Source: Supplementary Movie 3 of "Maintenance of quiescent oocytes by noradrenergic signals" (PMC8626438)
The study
The authors test what octopamine (invertebrates) and norepinephrine (vertebrates) do in the ovary, using mutants that cannot make or sense them. In C. elegans hermaphrodites, oocytes lie inside a contractile gonadal sheath and are fertilised by the worm's own sperm, stored in the spermatheca.

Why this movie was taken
It is one of three matching recordings (Movie 1 wild type, Movie 2 tbh-1 mutant, Movie 3 tdc-1 mutant) made to examine gonadal sheath contraction and ovulation. This worm is a tdc-1 mutant, lacking tyrosine decarboxylase, an enzyme needed to make octopamine. Young adults (0 or 1 embryo) were anaesthetised for 30 min in M9 with 0.01% tetramisole. Single panel, transmitted light (looks like DIC), no fluorescent marker. Methods: recordings of 60 min at 20 frames/s; playback is 10 times the recorded speed. How much of the recording this clip covers is not stated. No clock or scale bar is visible in the frames supplied.

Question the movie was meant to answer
How do the gonadal sheath and oocytes behave over time in a worm lacking this enzyme, compared with wild type?

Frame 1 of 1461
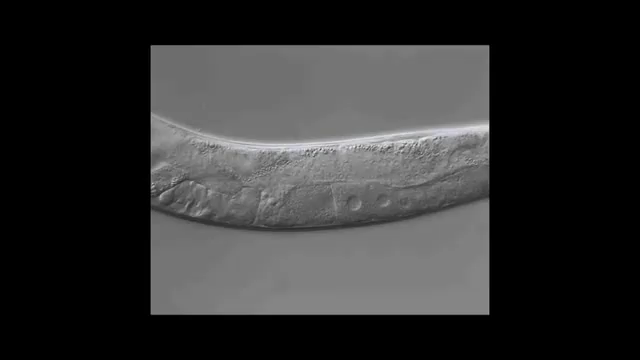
This is one arm of a hermaphrodite's gonad, where oocytes queue single file inside a tube of thin, smooth-muscle-like sheath cells leading to the spermatheca. From other work, sperm release major sperm protein, which triggers the oldest oocyte to mature: its nuclear envelope breaks down and its cortex rearranges. IP3 and calcium signalling drives sheath contractions, which push the oocyte and pull the spermathecal neck over it, roughly every 20 minutes per arm in wild type (PMC6473838). TDC-1 converts tyrosine to tyramine, the precursor of octopamine. In reporter worms TBH-1 appears in sheath cells, whereas TDC-1 appears in the oocytes (PMC11488851), so the two cell types may share the synthesis. This mutant should lack tyramine as well as octopamine, so the tbh-1 movie is needed to separate their effects. Tetramisole holds the body wall muscles still, leaving sheath movements easier to see.

Three oocytes show round, intact nuclei, as expected during prophase arrest. Beyond a straight cell boundary lies a larger, granular cell, probably the most proximal oocyte. No nucleus is evident in it, so it may have begun maturing, or its nucleus may lie outside this focal plane. The rougher tissue at its far end is probably the spermatheca, with the folded uterus beyond. One frame cannot reveal sheath contractions.

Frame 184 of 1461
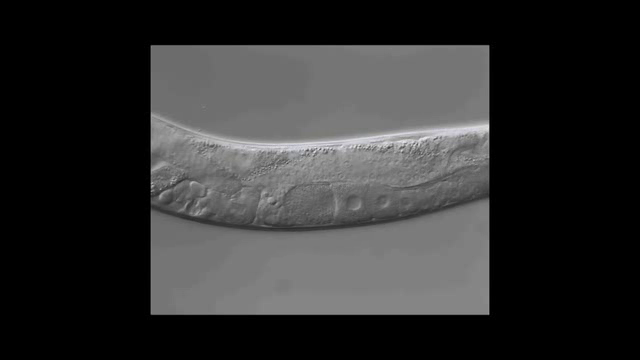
The sheath gives only a few weak twitches in this interval, and ovulation has not begun. Near frames 70, 112 and 157 the neighbouring oocytes' nuclei jerk along the tube by about a tenth of a nuclear diameter and return, while the intestine beside them stays still, so these are probably brief sheath contractions and not a shift of the whole worm. They leave the queue's spacing and the wall behind the most proximal oocyte almost unchanged, so they produce no net push.

That oocyte's outline toward the probable spermatheca now reads as a rounded front, and it still shows no nucleus, although its neighbours' nuclei stay sharp. That strengthens the case that its nuclear envelope has broken down and its cortex is rounding up as maturation proceeds, but the breakdown itself was not seen, and slightly better focus may exaggerate the rounding.

Beyond the spermatheca, soft lobes in the probable uterus change shape repeatedly without moving away. These may be flexible uterine folds or fluid-filled pockets shifting under local pressure. They are not evidence of sheath contraction.

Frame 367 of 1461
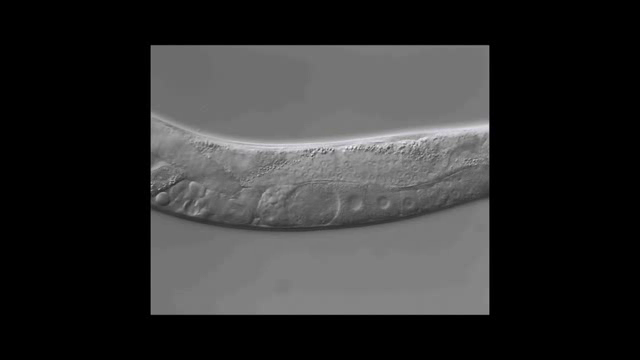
The sheath is now contracting rhythmically while the most proximal oocyte rounds up. The nuclei behind that oocyte jerk back and forth along the tube about seven times in this interval, roughly every nine seconds if playback is 30 frames per second, and the jerks grow to a tenth or more of a nuclear diameter. The oocyte's rear wall twitches too, whereas the neighbouring intestine stays nearly still. Sheath contractions that become regular and stronger as ovulation nears are what wild type is known for, so this rhythm does not require TDC-1. The worm's own movement is too small to explain it.

The oocyte's wall against the next oocyte, nearly straight before, bows progressively toward that neighbour and stays bowed, while its opposite end remains rounded against the probable spermatheca. In wild type, the oocyte loses its cylindrical shape this way through remodelling of its cortical cytoskeleton. The continued absence of a visible nucleus fits maturation. This steady, one-way bulge fits cortical rounding better than the brief twitches, although sustained sheath tension could contribute.

The neighbouring nuclei stay intact and return after each jerk, so the twitches do not yet advance the queue. The granular bodies in the probable spermatheca, likely stored sperm, stand out more clearly, partly through focus, but it has not opened over the oocyte.

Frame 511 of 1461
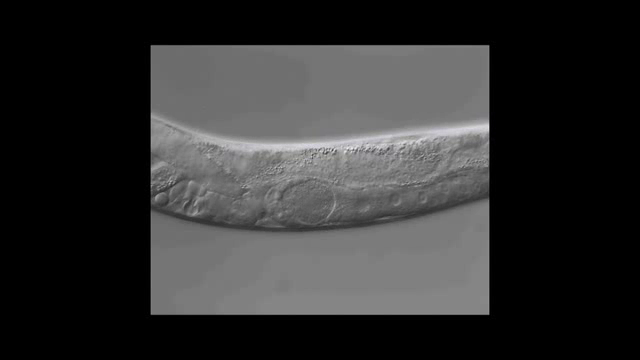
The gonad arm now draws the spermatheca toward the mature oocyte, probably the opening phase of ovulation. The oocyte becomes nearly spherical but barely advances, while the granular spermathecal tissue beyond it thins into a cap curving around its front, and that tissue's far edge moves steadily toward the oocyte. Contracting sheath cells could produce this by pulling on the distal spermatheca. Pressure from the rounding oocyte could also flatten the cap, but would not readily explain its far edge moving inward.

Sheath twitches continue at first, about five of them, then fade as a sustained shift takes over. The younger oocytes' nuclei move away from the spermatheca by about two thirds to one nuclear diameter, while the wall of the mature oocyte shifts slightly the other way and the tube narrows just behind it. The sheath is probably holding tension and squeezing the neighbouring oocyte, displacing its contents distally. A changed focal plane makes its nucleus fainter, so this is not evidence of its maturation.

The mutant therefore generates both rhythmic twitches and sustained sheath tension. Entry into the spermatheca is not yet clear.

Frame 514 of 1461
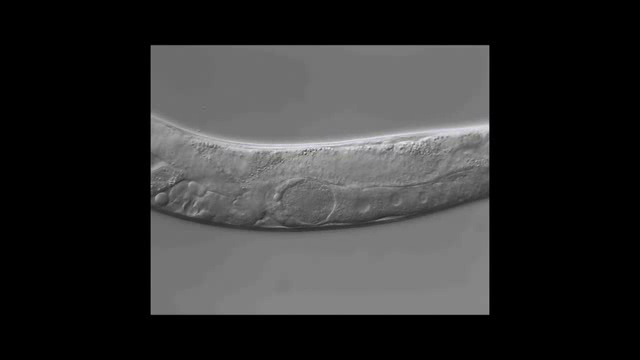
The mature oocyte holds its place over this very short interval, probably about a second or so of real time, with no resolvable sheath contraction or advance into the spermatheca. Its wall against the next oocyte keeps the same bow, and the younger nuclei barely shift.

Most of the apparent change comes from a new focal plane, since the intestinal granules and body wall change sharpness together. In this plane, the tissue over the oocyte's front and the side facing the intestine appears as a close-fitting fold ending in a small bulge, while its outer rim fades. This may be the distal lip of the spermatheca lying against the oocyte, but the view cannot show whether it has opened or slid forward.

The neighbouring oocyte's nucleus remains visible, consistent with continued arrest while only the oldest oocyte matures.

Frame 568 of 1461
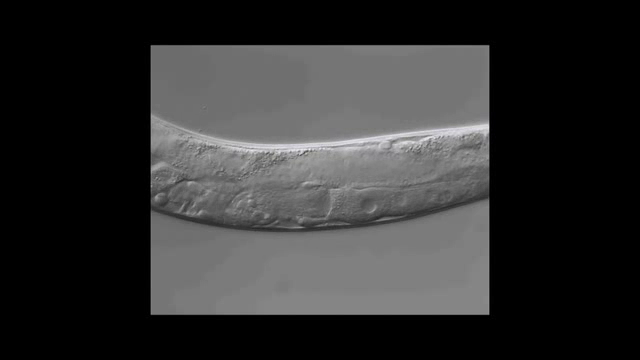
The mutant is now ovulating: the distal spermatheca has opened and is being drawn over the mature oocyte. The folds on the oocyte's two sides, probably the rims of the spermathecal opening, slide back along it away from the uterus. Meanwhile its front loses its round outline and streams forward among the coarse bodies that are probably sperm and spermathecal folds. Its rear wall hardly moves at first, then shifts slightly toward the spermatheca and flattens late, as the cell stretches through the opening. Retreating rims with a nearly fixed rear fit sheath cells pulling the spermatheca over the oocyte better than a push from behind. The next oocyte's nucleus also travels away from the spermatheca, by nearly half its diameter, which is opposite to what a forward push on the queue would do.

This supports the earlier reading that the fold was the distal lip, and that the sheath was pulling. Sheath contraction and spermathecal dilation, both known to depend on IP3 and calcium signalling, can therefore reach this stage without TDC-1, though their rate still needs comparison with wild type. Entry is incomplete, and fertilisation cannot be seen.

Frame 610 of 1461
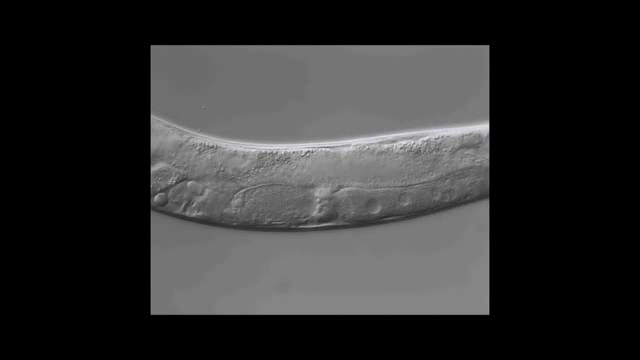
The mutant completes oocyte entry: the distal spermatheca passes over the oocyte's rear and closes behind it. Its two rims first slide back to the rear wall, which rounds off, then converge into a narrow, folded plug between this oocyte and the next. Sheath cells probably finish the pull, while circumferential actomyosin in the distal spermatheca, known from other work to drive constriction, closes the neck. The small bodies in the plug may be compressed folds or trapped sperm.

The oocyte now fills the spermatheca as an elongated cell with a smooth, rounded front, although changing focus sharpens that outline. It stays whole, with no visible pinching by the closing neck, and has not moved into the uterus. Sperm contact is likely here, but fertilisation is not visible.

The next oocyte keeps its intact nucleus, which shifts only slightly away from the spermatheca, so the queue has not yet advanced. TDC-1 is therefore not strictly required for sheath-assisted entry or distal closure in this worm.

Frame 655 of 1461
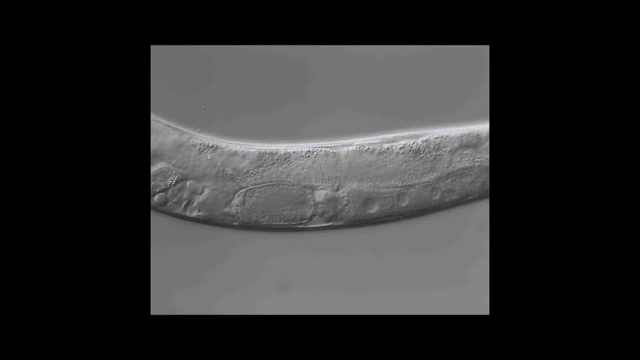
The spermatheca now holds the ovulated oocyte behind a closed distal neck, with no sign of release into the uterus. The oocyte keeps its length and its front stays in place, while its rear becomes a distinct, rounded end. A small clear space opens beside that end, next to the body wall. Constriction of the distal spermatheca probably separates the oocyte from the gonad arm, so that later contraction could drive it toward the uterus rather than back. The uterine valve presumably remains shut.

The neck tissue broadens and bulges into soft lobes between the two oocytes, probably as cells stretched during entry recoil and fold, though refocusing accounts for part of the change. Small bodies beside the next oocyte could be sperm or folds.

The younger oocytes reach their farthest point from the spermatheca and turn back. The next oocyte's nucleus, about one and a half of its own diameters from where it began, holds there and then returns by about a quarter of a diameter, and the nuclei behind it return by less. The sheath therefore probably starts to relax once the neck has closed, although refocusing makes the exact turning point uncertain. The nucleus stays intact. The oocyte's sharper outline late on is largely focus and does not show eggshell formation or fertilisation.

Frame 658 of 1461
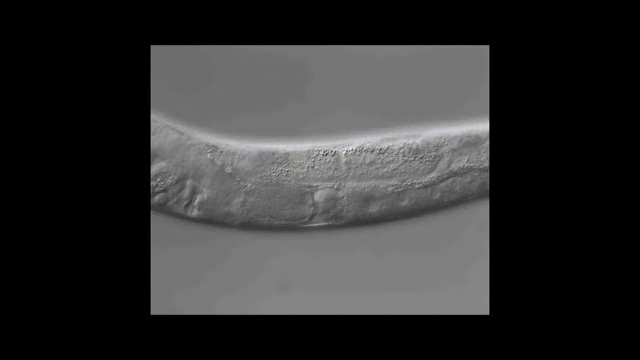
The spermatheca keeps hold of the ovulated oocyte over this very short interval, probably about a second of real time, with no resolvable contraction, release or advance of the queue. The oocyte's rear stays rounded in the same place, and the clear space between it and the body wall persists. Its front outline and the nearest younger nucleus fade because the focal plane has shifted, as the sharpened intestinal granules show. The fading therefore signals neither exit into the uterus nor nuclear envelope breakdown in the next oocyte.

This plane does show the closed neck more clearly: a smooth, rounded lobe sits directly against the oocyte's rear, separated from it by a distinct boundary. The lobe is probably a spermathecal neck cell or fold bunched up by constriction. A small fluid pocket is also possible, and without a membrane marker a pinched-off piece of oocyte cannot be fully excluded. Either way, the oocyte remains separated from the gonad arm.

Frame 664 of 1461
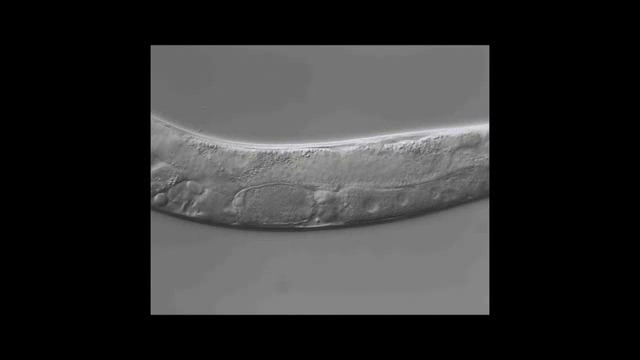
The spermatheca still holds the whole oocyte over these few seconds at most, with no resolvable contraction, release or advance of the queue. The focal plane has shifted back, as intestinal granules and body wall change sharpness together, so the reappearing outlines are not new events.

This plane shows a double contour wrapping the oocyte's front and the side facing the intestine, probably the stretched spermathecal wall lying close against the cell. The small lobe at the front may be folded tissue near the spermatheca-uterine valve, which presumably remains shut because no oocyte material extends past it.

At the distal neck, the single smooth lobe gives way to several smaller lobes and granules. That favours bunched neck tissue over a pinched-off piece of oocyte, without excluding the latter. Small bodies between the neck and the next oocyte could be displaced sperm. That oocyte's round nucleus is clearly intact, confirming that its earlier fading was optical and that it has not visibly begun maturing.

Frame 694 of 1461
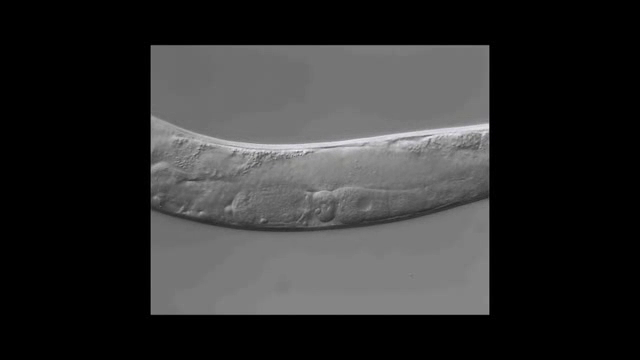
The spermatheca still holds the ovulated oocyte, while the younger oocytes move back toward the closed neck. Over what is probably about ten seconds, the next oocyte's nucleus travels nearly half its own diameter toward the spermatheca, and its granular leading end reads as a smooth dome pressed against the neck. This reverses the distal shift seen during ovulation, so the queue is probably relaxing back as sheath tension falls. Weak sheath squeezing could also do it, and a marked change of focal plane midway makes the dome look sharper. The nucleus stays round and intact, so maturation has not visibly started.

This plane shows the neck as a smooth, rounded lobe holding at least one small round body. The body could be a trapped sperm, a vesicle or a spermathecal cell nucleus. The lobe lacks the granular texture of oocyte cytoplasm, which again favours bunched neck tissue. The ovulated oocyte's outline fades with focus, and no oocyte material is seen entering the uterus.

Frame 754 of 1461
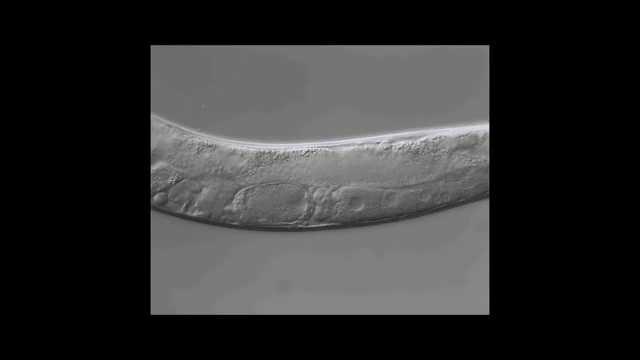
The younger oocytes continue creeping toward the closed neck while the spermatheca holds the ovulated oocyte. Over what is probably about 20 seconds, the next oocyte's nucleus moves slowly and steadily toward the spermatheca, and the nuclei farther back shift less. The drift continues in a nearly steady focal plane, so it is real. Its smooth, one-way course fits elastic relaxation of the stretched sheath better than repeated contractions, though sustained weak sheath tone could contribute. The nucleus stays round and intact, consistent with continued arrest.

The ovulated oocyte keeps its length and smooth front, with no visible passage into the uterus, so the spermathecal wall produces no expelling squeeze here. A smooth, granule-poor patch persists near its rear. It might mark the meiotic spindle region, since the oocyte nucleus usually lies at the end away from the spermatheca before breakdown, but uneven thickness could produce the same look.

The neck's single smooth lobe becomes a folded cluster when focus returns, so this is not a new remodelling event.

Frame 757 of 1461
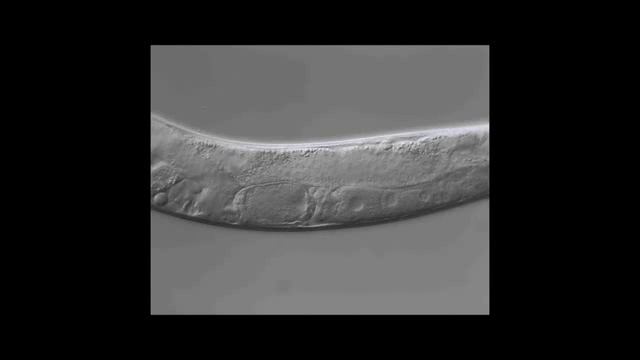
The spermatheca keeps the ovulated oocyte closed in over this very short interval, probably about a second or two of real time, with no resolvable squeeze, release or advance of the queue. The focal plane shifts, so the next oocyte's nucleus softens while those behind it become clearer. All remain round and in order, so the softening is not nuclear envelope breakdown.

This plane shows small bodies between the oocyte's rounded front and the thin wall over it, probably sperm or folded spermathecal cells near the uterine valve. Sperm here would be well placed for contact, but fertilisation is not visible. The smooth patch near the oocyte's rear loses contrast with focus, which makes uneven thickness likelier and weakens the suggestion of a meiotic spindle region.

A faint row of small round outlines appears between this gonad arm and the intestine. These may be germ cell nuclei of the reflexed distal arm, though intestinal granules are also possible.

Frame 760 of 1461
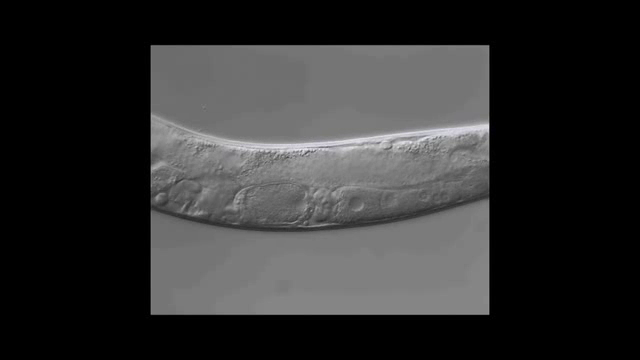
The spermatheca keeps the ovulated oocyte enclosed over this interval, probably a second or two of real time, with no resolvable squeeze, release or advance of the queue. The oocyte's ends hold their positions, and most apparent change is refocusing, since intestinal granules, body wall and uterine folds change sharpness together.

The small bodies between the oocyte's front and the spermathecal wall persist in this plane, so they are real structures, still either sperm or folded cells near the uterine valve. The neck again resolves into several rounded bodies, consistent with bunched spermathecal cells, possibly with trapped sperm.

The next oocyte's nucleus sharpens without moving, confirming its continued arrest. Farther back, smaller nuclei lie closer together, as expected of younger oocytes that have not finished growing. The faint row beside the intestine fades with focus, leaving its identity unresolved.

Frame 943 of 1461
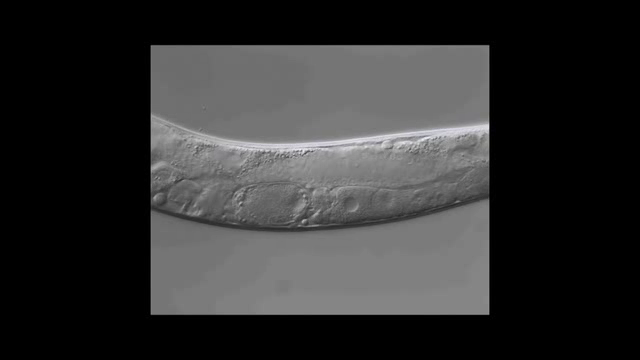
The spermatheca still holds the ovulated oocyte over what is probably about a minute, and the cell starts to creep toward the uterus near the end. For most of the interval its front, interior and rear stay still. From about frame 890 they move together, reaching roughly a tenth of a nuclear diameter, while its ends look more curved. Small round bodies line the gap between its front and the thin spermathecal wall, and ring its rear. They are probably sperm, or spermathecal cells bunched between wall and oocyte. Cortical tension in the oocyte or gentle circumferential constriction by the spermatheca could produce the curving, though refocusing sharpens it. No oocyte material enters the uterus.

The smooth patch at the oocyte's rear persists and sharpens late, restoring the meiotic spindle region as a candidate after I had leaned toward uneven thickness. Neither fertilisation nor a spindle can be confirmed here.

The next oocyte continues settling toward the neck, which shortens as its lobes pack together. Its slow, one-way advance again favours relaxation, because the rhythmic sheath twitches seen before ovulation are now almost absent. Its intact nucleus indicates continued arrest.

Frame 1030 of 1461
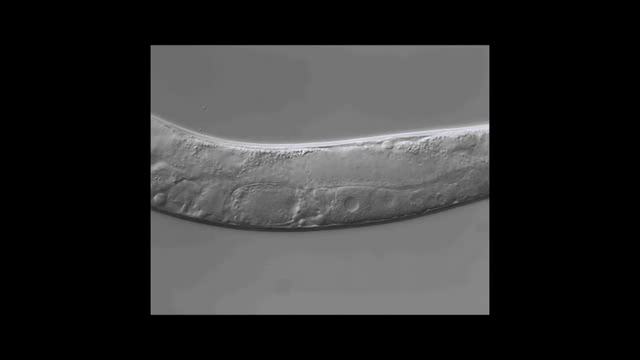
The ovulated oocyte continues to creep toward the uterus inside the spermatheca. Over probably about half a minute, its front, interior and rear shift together, by a tenth to a quarter of a nuclear diameter, while the wall enclosing its front barely moves. The gap between wall and front therefore narrows as the oocyte crowds into it, and the rear looks flatter. Constriction of the distal spermatheca, where calcium pulses are known to begin before travelling toward the uterus (PMC3650001), could press the cell forward, but the rear does not clearly lead the front, so the movement alone does not show where the force arises. No oocyte material passes the front, so exit has not begun. The shift is small, and some of the front's change is due to focus.

The neck tissue broadens into lobes filling the space left behind, reversing its earlier shortening. The next oocyte's nucleus stays intact and nearly still, so the queue's advance has stalled and is not pushing the ovulated oocyte. The smooth patch at the oocyte's rear narrows to a band following the flattening edge, which favours a surface or thickness effect over a meiotic spindle region.

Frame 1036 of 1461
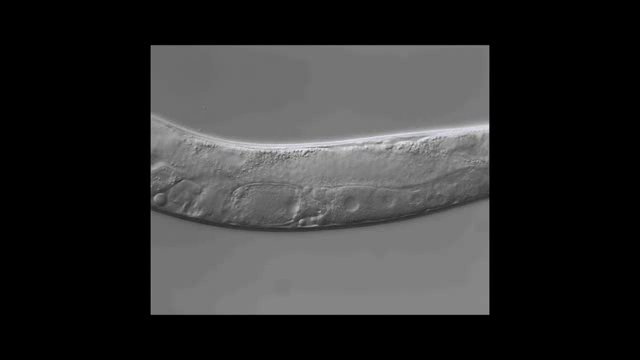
The spermatheca keeps the ovulated oocyte enclosed over this interval, probably about two seconds of real time, with no resolvable squeeze or release. The oocyte's rear stays flattened and its front holds its position even as the focal plane shifts and partly returns. The flattening is therefore unlikely to be only an optical effect, which modestly supports distal constriction, but the uterus-ward push does not visibly progress here.

The closed neck shows rounded bodies on both its body wall and intestinal sides, flanking the oocyte's rear. That arrangement fits an optical section through a ring of bunched spermathecal cells. The smaller bodies beside the body wall, which looked more fused before, could also be trapped sperm; refocusing separates them, so they have not newly formed.

The next oocyte's nucleus stays round and in place, and the following nucleus becomes clearer with focus. Both oocytes thus still look arrested, and the queue's advance remains stalled.

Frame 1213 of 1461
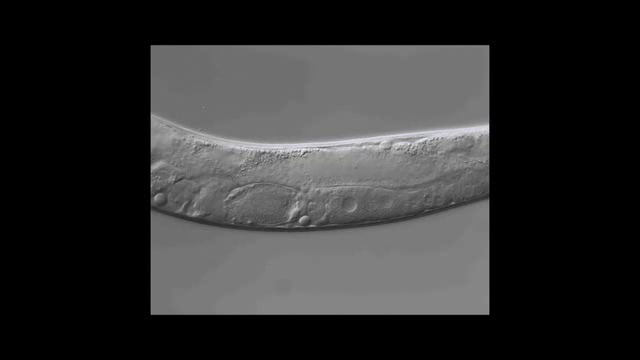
The spermatheca carries the ovulated oocyte farther toward the uterus, but has not released it. Over what is probably about a minute, the oocyte's front advances slowly and steadily while its rear follows less, so the cell lengthens. The small bodies ahead of it spread into a thin, compressed layer against the wall on the intestinal side. Continued spermathecal constriction could raise pressure and drive the cell forward, with the wall near the uterine valve now yielding. No oocyte material clearly passes beyond the enclosing wall, so valve opening cannot be inferred.

Beside the closed neck, one of the small bodies near the body wall is replaced within about seven seconds (frames 1099 to 1120) by a smooth sphere about three quarters as wide as an oocyte nucleus. Its small neighbour stays beside it at first and fades from view only later, so the sphere did not form by merging with it. It swelled or rolled into the focal plane, and then persists. It looks large for a sperm; a rounded fluid pocket, a swollen cell or a pinched-off oocyte fragment is possible.

The next oocyte's nucleus stays intact and drifts only slightly toward the neck, with no clear sheath contraction.

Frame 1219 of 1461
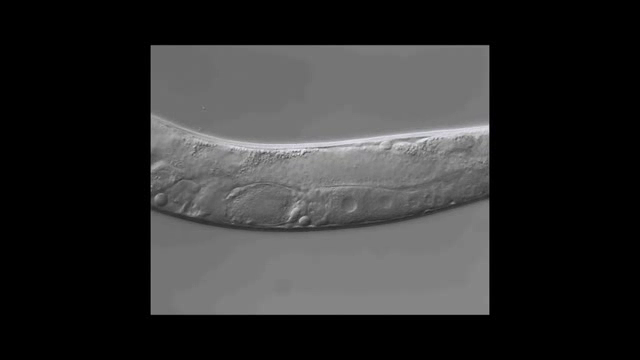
The spermatheca keeps the ovulated oocyte enclosed over this interval, probably about two seconds of real time, with no resolvable squeeze or release. Both ends of the oocyte hold their positions while the focal plane shifts and partly returns, so the slow advance toward the uterus makes no measurable progress here. The small bodies compressed along the intestinal side of its front also stay put, and no oocyte material passes them.

The smooth sphere beside the closed neck keeps its size and place through the refocusing, so it is a real body and not a product of one optical section. A similar sphere lies near the body wall beside the probable uterus. That resemblance makes an oocyte fragment somewhat less compelling and a fluid-filled vesicle or rounded cell more plausible, though texture alone cannot decide.

The next oocyte's nucleus remains round and still, and the nucleus behind it becomes clearer with focus. Both oocytes still look arrested, with no evident sheath contraction.

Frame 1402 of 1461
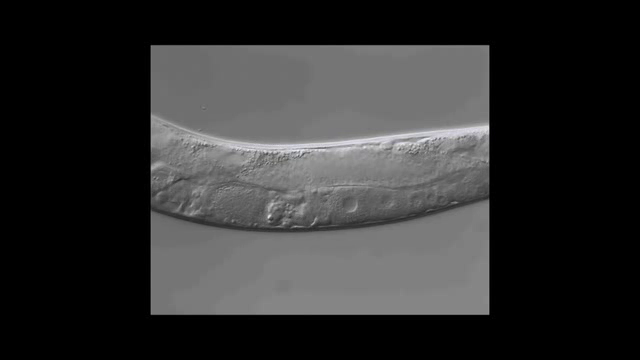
The mutant's spermatheca now releases the ovulated cell, probably a newly fertilised embryo, into the uterus. Exit begins near frame 1255, when its front surges past the small bodies that had capped it, and its rear clears the spermatheca by about frame 1380, some 40 seconds later at 30 frames per second. These bodies slide rearward along its intestinal side, against its direction of travel, and reach its rear as the cell clears the opening. They are therefore better read as the retreating rim of the valve or folded spermathecal cells than as the sperm layer I favoured earlier.

The emptied spermatheca collapses behind the cell into a compact, granular mass of folds, probably with remaining sperm. Actomyosin contraction, known to expel embryos here, probably combines with valve opening and wall recoil. The cell leaves whole, though its outline softens with focus and no eggshell is resolved.

The smooth sphere at the neck does not burst or leave. It flattens into an oval, then a thin strip along the body wall that shifts toward the next oocyte, so it is soft and was probably squashed as the neck tissue rearranged. The next oocyte's nucleus stays intact and nearly still, so sheath pushing does not drive this exit. Thus TDC-1 is not strictly required for one complete transit.

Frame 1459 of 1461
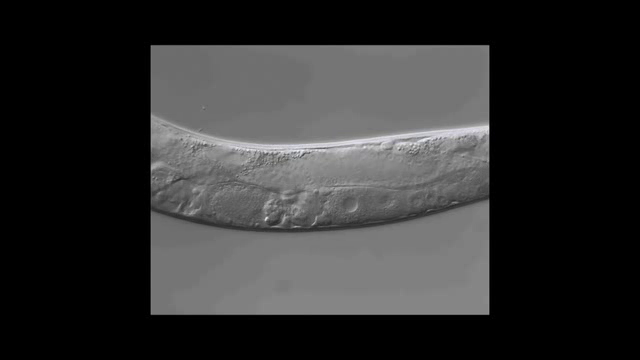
The spermatheca is settling back into its empty state behind the released cell, which now rests in the uterus. Over probably about 20 seconds, its coarse bodies gather into a compact, rounded cluster that shifts slightly toward the uterus and presses against the cell's rear. The cell's front stays in place, so it shortens a little and does not travel farther. The cluster is probably the closing valve and adjoining folded wall, recoiling after being stretched, perhaps with retained sperm that could fertilise the next oocyte. Behind it, small bodies blend into broader lobes, partly through focus.

The next oocyte's nucleus stays intact and nearly still, so exit has triggered neither visible maturation nor a return of the rhythmic sheath twitches.

If playback is about 30 frames per second, the cell spent roughly four minutes between neck closure and clearing the spermatheca. That is no slower than one published wild-type first ovulation, in which the valve began to dilate about five and a half minutes after entry began (PMC3650001), although conditions differed. This worm therefore completes one transit without TDC-1, but a single ovulation cannot reveal whether the interval between ovulations is altered.

